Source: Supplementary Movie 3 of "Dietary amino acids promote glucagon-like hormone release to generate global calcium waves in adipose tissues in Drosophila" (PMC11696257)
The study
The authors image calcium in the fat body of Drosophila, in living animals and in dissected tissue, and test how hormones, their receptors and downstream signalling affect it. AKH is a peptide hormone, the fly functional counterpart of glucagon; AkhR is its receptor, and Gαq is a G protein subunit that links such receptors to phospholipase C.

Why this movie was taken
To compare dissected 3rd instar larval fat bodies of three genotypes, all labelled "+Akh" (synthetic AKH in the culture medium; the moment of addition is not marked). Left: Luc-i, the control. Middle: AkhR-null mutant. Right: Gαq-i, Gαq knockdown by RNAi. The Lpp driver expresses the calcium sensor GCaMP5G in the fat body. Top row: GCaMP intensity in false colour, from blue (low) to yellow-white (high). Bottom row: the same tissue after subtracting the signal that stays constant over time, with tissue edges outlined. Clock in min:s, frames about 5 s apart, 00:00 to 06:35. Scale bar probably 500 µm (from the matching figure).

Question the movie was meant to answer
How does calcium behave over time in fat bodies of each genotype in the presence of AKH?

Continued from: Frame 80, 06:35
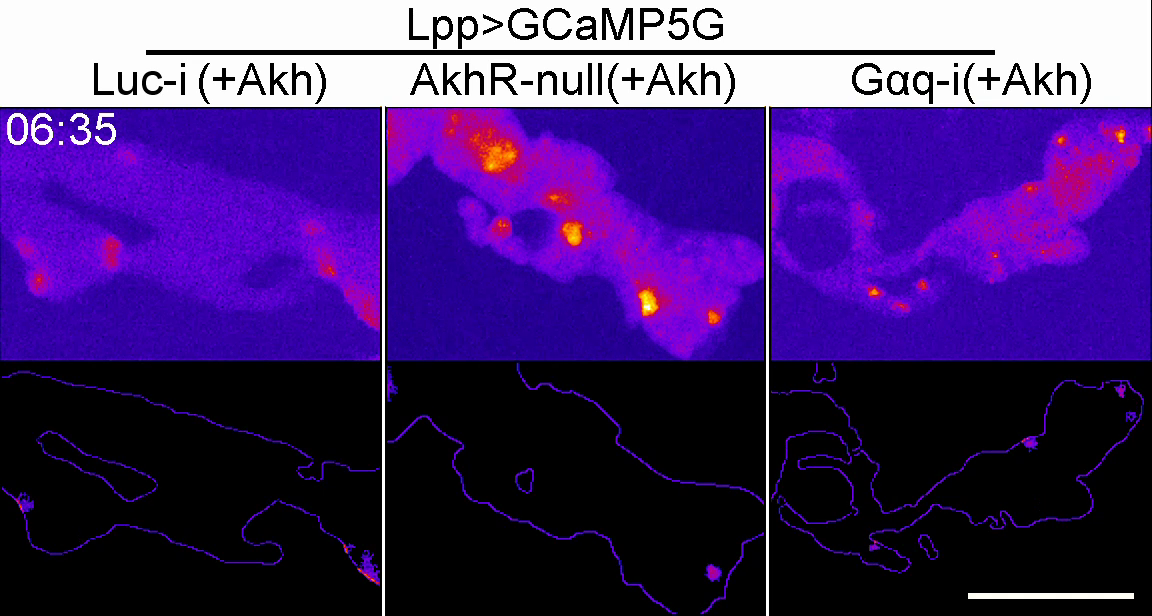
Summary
The larval fat body stores fuel, and AKH prompts its cells to release it. AkhR probably acts through Gαq and phospholipase C to make IP3, which releases ER calcium; gap junctions may then recruit neighbours. Control cells started in small edge groups (00:10–00:50), spread at roughly 3–15 µm/s (if the bar is 500 µm), and fused into a band along one margin by 01:30. The lobe margin filled by 01:45. Cells that fired first generally recovered first, and most had cleared by 02:30–03:10, presumably through SERCA and plasma-membrane pumps. A second round began around 03:45, occupied much the same regions by 04:50 and cleared by about 06:05. Smaller groups fired on their own schedules, and new foci were rising at 06:35. AkhR-null cells kept steady bright spots and produced only scattered, roughly cell-sized rises; the strongest came from the same cell, around 02:00 and again from 05:35–05:40. Gαq-knockdown cells showed local flickers, a stationary patch in the looped end (about 02:10–04:10) and one response in the broad end that started around 02:10, crept toward the tissue end at up to about 3 µm/s and dwindled after 05:25.

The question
With AKH present, control fat body produces repeated, spreading calcium waves. AkhR-null tissue is nearly static, and Gαq-knockdown tissue shows local activity with slow, limited spread. The movie answers the genotype comparison clearly at the level of these samples: 01:45 and 04:50 show control waves beside a silent mutant, 03:10 shows a large Gαq-knockdown patch, and 06:35 shows an isolated AkhR-null focus. It only partly answers whether AKH causes the waves, because it includes no hormone-free control, no marked addition and one tissue per genotype. Companion movies help: isolated fat body alone stays silent while fat body cultured with brain shows waves (Supplementary Movie 2), and Inx2 knockdown breaks the waves into much smaller patches (Supplementary Movie 5), which supports gap-junction relay that this movie can only suggest. Subtraction also hides sustained elevation, so steady calcium levels cannot be compared.

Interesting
Control waves repeat in place. The patterns at 01:45 and 04:50 nearly match, the long margin restarts within about 20 µm of the same site, and regions refire after roughly 2.5–3.5 minutes. Some edge cells may act as initiators with a local refractory period, as modelled in wing discs (PMC8601605). I am confident of the repeat, less so of a rhythm from two or three rounds. Longer recordings with varied AKH doses, ER-calcium sensors and phospholipase C reporters would test this.

Gαq-knockdown tissue retains slow recruitment, visible from 02:30 to 04:15, including separate patches that fuse as in control. Incomplete knockdown or another G protein could explain it; confidence is moderate. Gαq-null clones and phospholipase C inhibition could distinguish these.

Single cells can fire, even twice, or stay bright without AkhR, as in the end focus at 02:15 and 06:35, yet do not recruit neighbours. AkhR signalling might therefore prime neighbours for spread, or these cells may be stressed or poorly coupled; confidence is low. Viability dyes, and uncaging IP3 in one cell with and without AkhR or AKH, would separate these.

